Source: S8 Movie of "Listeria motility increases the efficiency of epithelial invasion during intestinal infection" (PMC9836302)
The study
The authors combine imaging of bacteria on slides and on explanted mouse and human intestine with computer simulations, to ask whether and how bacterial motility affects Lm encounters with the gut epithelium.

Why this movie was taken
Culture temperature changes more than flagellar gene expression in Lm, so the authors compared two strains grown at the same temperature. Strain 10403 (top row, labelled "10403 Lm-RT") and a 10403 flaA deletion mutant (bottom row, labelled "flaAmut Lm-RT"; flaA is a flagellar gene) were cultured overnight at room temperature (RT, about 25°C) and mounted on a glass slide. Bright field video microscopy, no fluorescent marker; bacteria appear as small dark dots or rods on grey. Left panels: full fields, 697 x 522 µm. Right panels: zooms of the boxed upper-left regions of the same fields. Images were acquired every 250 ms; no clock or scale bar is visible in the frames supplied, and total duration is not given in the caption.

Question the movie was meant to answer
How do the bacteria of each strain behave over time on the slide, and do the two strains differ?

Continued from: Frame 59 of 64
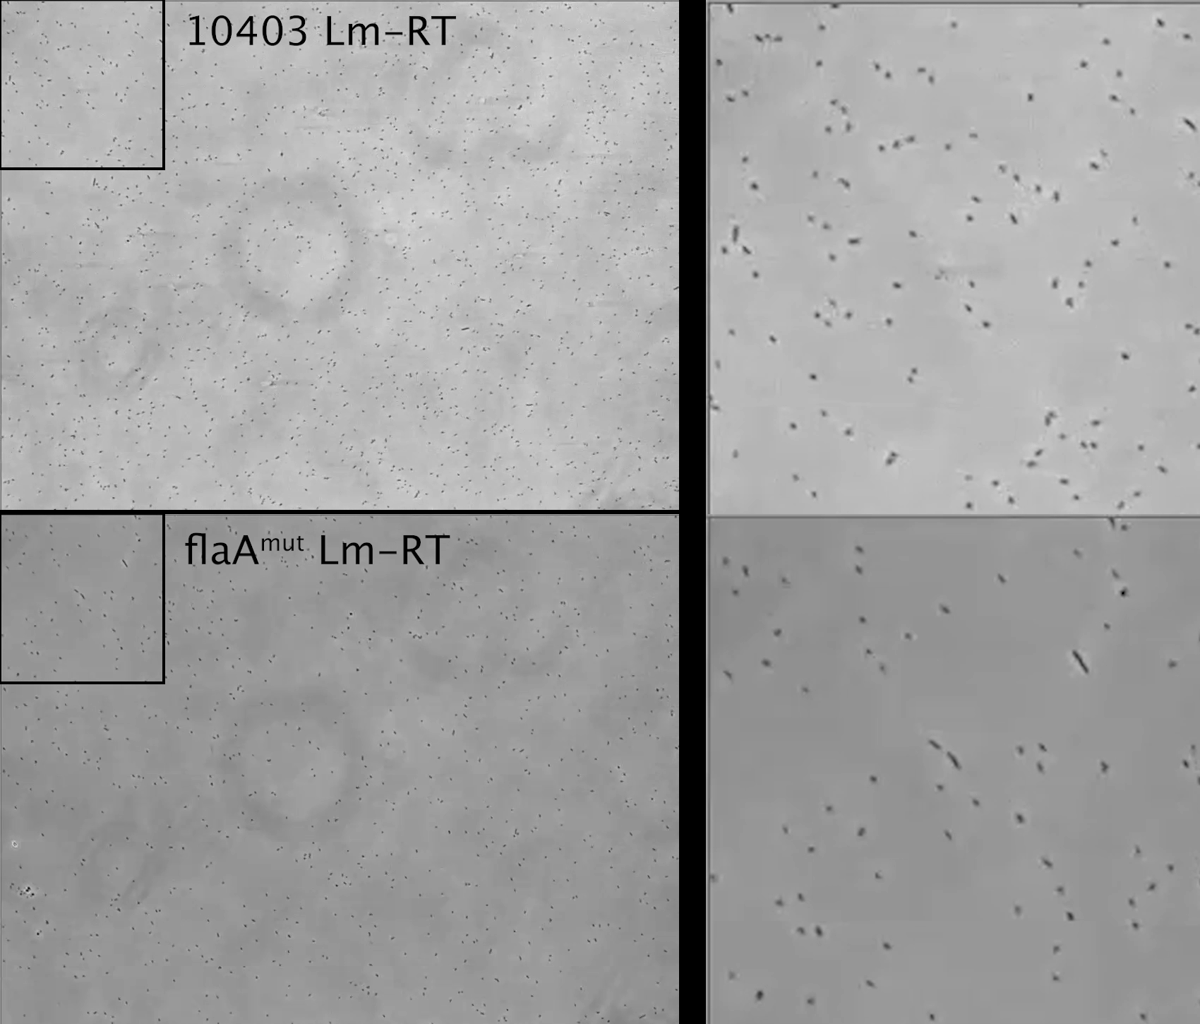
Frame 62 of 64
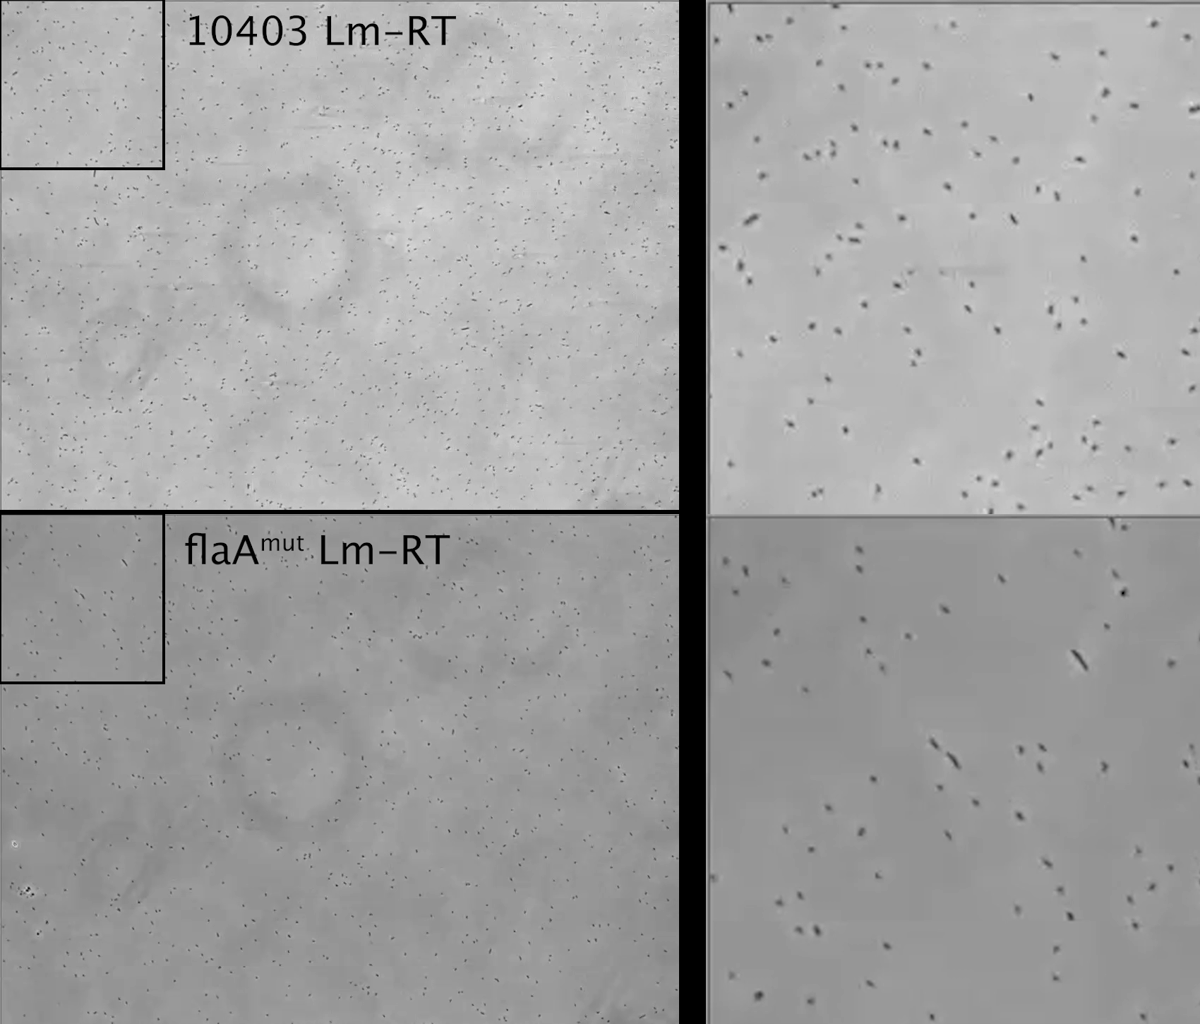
The 10403 cells complete the same reorientation and separation seen in frames 26–30, so this is the replay continuing and not an independent repeat. The elongated cell on the left swings from nearly upright to a shallow tilt while its centre moves about 7 µm. Its steps lengthen from under 2 to about 3 µm as body axis and heading come into line, reaching roughly 12 µm/s if frames are 250 ms apart. Turning therefore gives way smoothly to a run, as expected if its filaments rebundle, though they are not visible.

The two overlapping short rods lower in the zoom pull apart to about 16 µm, each with its own thrust, and the dark body at lower right opens into two separate rods. An isolated tilted rod stays fixed nearby, so no current carries them.

The flaA mutants move about 1 µm or less and never run. The fair summary is a contrast between a mixed swimming population and a passive one, resting on one short sequence per strain.

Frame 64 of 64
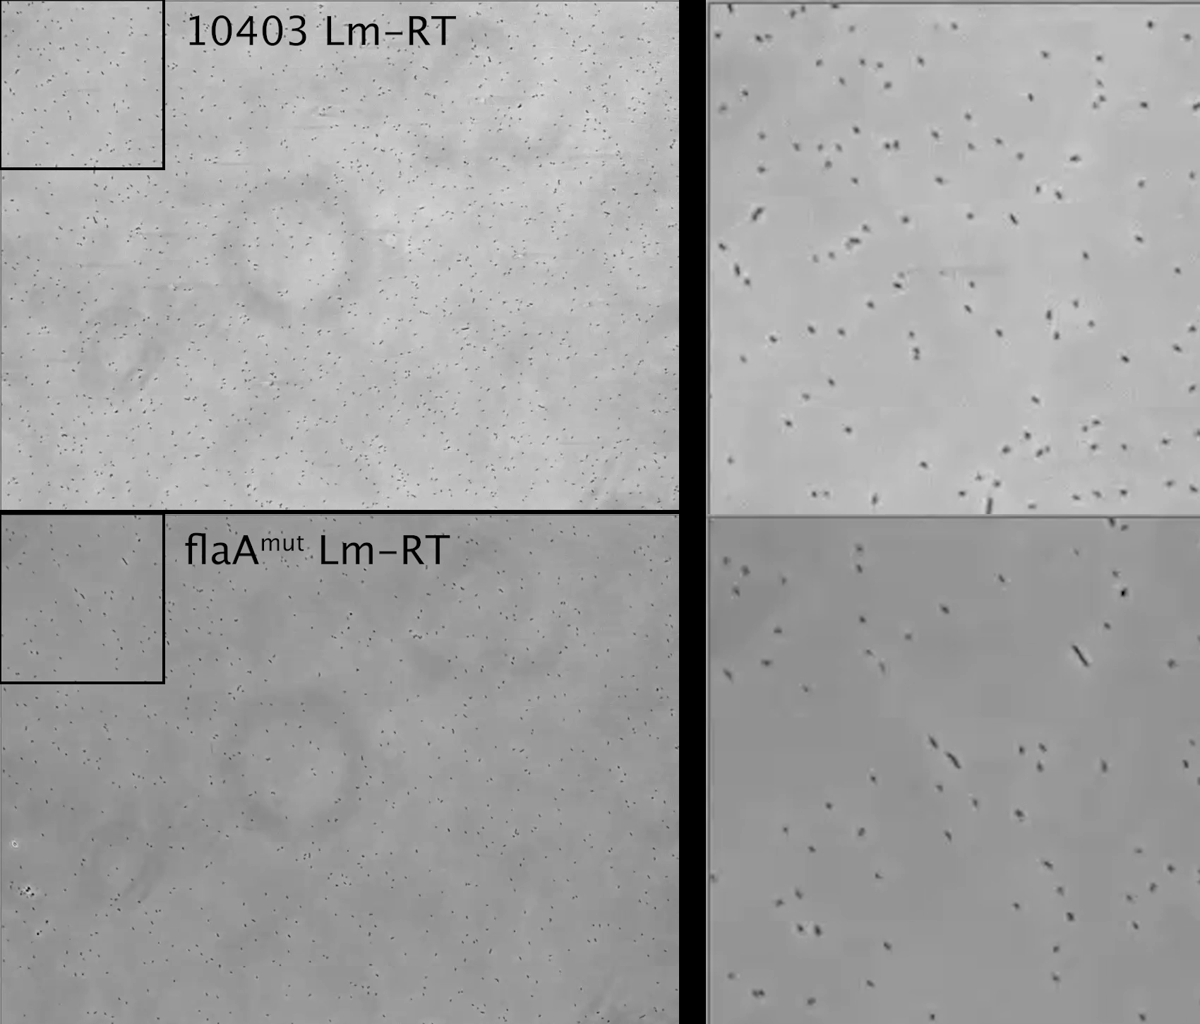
The 10403 cells complete one more step of the replay. Their positions then freeze together in the last frame, a repeated image, so the stop is not a loss of motility. In that step the long rod re-enters along its own axis from the lower edge of the zoom, its leading tip advancing about 4 µm, near 16 µm/s at 250 ms. This matches its entry at frame 31. The elongated cell on the left moves about 3 µm while its axis steepens again, so the smooth run I described at frame 62 is brief. An isolated tilted rod still holds its place.

The flaA mutants shift about 1–2 µm at most. Their long rod creeps 1.3 µm in the common drift direction, while most of its neighbours do not move.

Since both strains grew at the same temperature, the contrast points to flagella rather than cold-grown physiology as the source of motility. In other work a 10403 flaA deletion was non-motile, lacked visible flagella and swam again when flaA was restored [PMC2664462]; the same test here would confirm that the deletion alone explains it. Whether swimming increases encounters with gut epithelium cannot be judged on glass.

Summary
*Listeria* swims by rotating flagella built from FlaA; cold growth is known to favour their expression [PMC3150276]. The 10403 cells run along their own axes, stall, swing to new headings and run again, while neighbours stay fixed. Tracked moving cells have a median speed near 9 µm/s, and the longest rod reaches about 13–16 µm/s, if images are 250 ms apart (frames 7–15 and 31–34). They meet and separate without lasting adhesion (frames 22–32). Most flaA mutants do not move measurably; about one in six drifts slowly, all in one direction, without runs.

The clips loop. For 10403, one cycle is 33 frames holding 30 distinct images (7.5 s): frame 35 repeats frame 1, frame 48 repeats 15 and frame 51 repeats 19. Frames 35–64 are therefore no independent evidence, and the jumps at frames 15 and 48 are restarts. The mutant clip has its own 31-frame cycle (about 7 s), is frozen through frame 6, and restarts at frames 25 and 56. Those leaps undo a slow drift of just under 1 µm/s that carries 11 of about 67 tracked cells, including the long rod, 4–10 µm per cycle.

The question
The strains differ clearly. Many 10403 cells propel themselves on independent headings, turn and resume (frames 7–15, 22, 25, 28, 32 and 34), including opposed movements that no shared current could produce. Among the mutants about 80% move less than 1 µm in a whole cycle, and the rest move together, as passive cells in a weak current would. Growth at the same temperature therefore points to flagella rather than cold-grown physiology as the source of motility.

The answer is clear for presence or absence of swimming, but only partial for quantities: one short looped sequence per strain gives no reliable motile fraction, run length or turning rate. A secondary mutation in this strain is not excluded here, although in other work a 10403 flaA deletion regained motility when flaA was restored [PMC2664462]. Effects on gut encounters are untested in this movie.

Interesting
1. Cells of both strains hold fixed positions, but in very different proportions: about 17 of 107 10403 bodies in the zoom against roughly 50 of 69 mutants. One fixed 10403 rod turns in place by about 25–30°, as if held at one point. Attachment or settling may thus not need flagellin, and swimming may keep cells off the glass. I am confident of the stillness, not its cause; densities also differ. Compare passivated glass, and a mutant with flagella but no working motor (motAB), while tracking.

2. Long 10403 bodies, probably unseparated cells, run at least as fast as short rods. One of about 6 µm swings through roughly 130° in two steps with little travel (frames 32–34, shown only once) and bends in the middle during another turn (frames 10–14). Filaments on joined cells may coordinate, then push against each other. Confidence is moderate; overlap or glass drag could contribute. Label filaments and membranes, image away from glass, and test a chemotaxis mutant such as cheY.

3. Swimmers touch and separate within a second or so (frames 25–28). Propulsion may raise contacts without causing aggregation. Confidence is moderate, since crossing at different depths mimics touching. Use three-dimensional tracking at matched densities, over minutes.

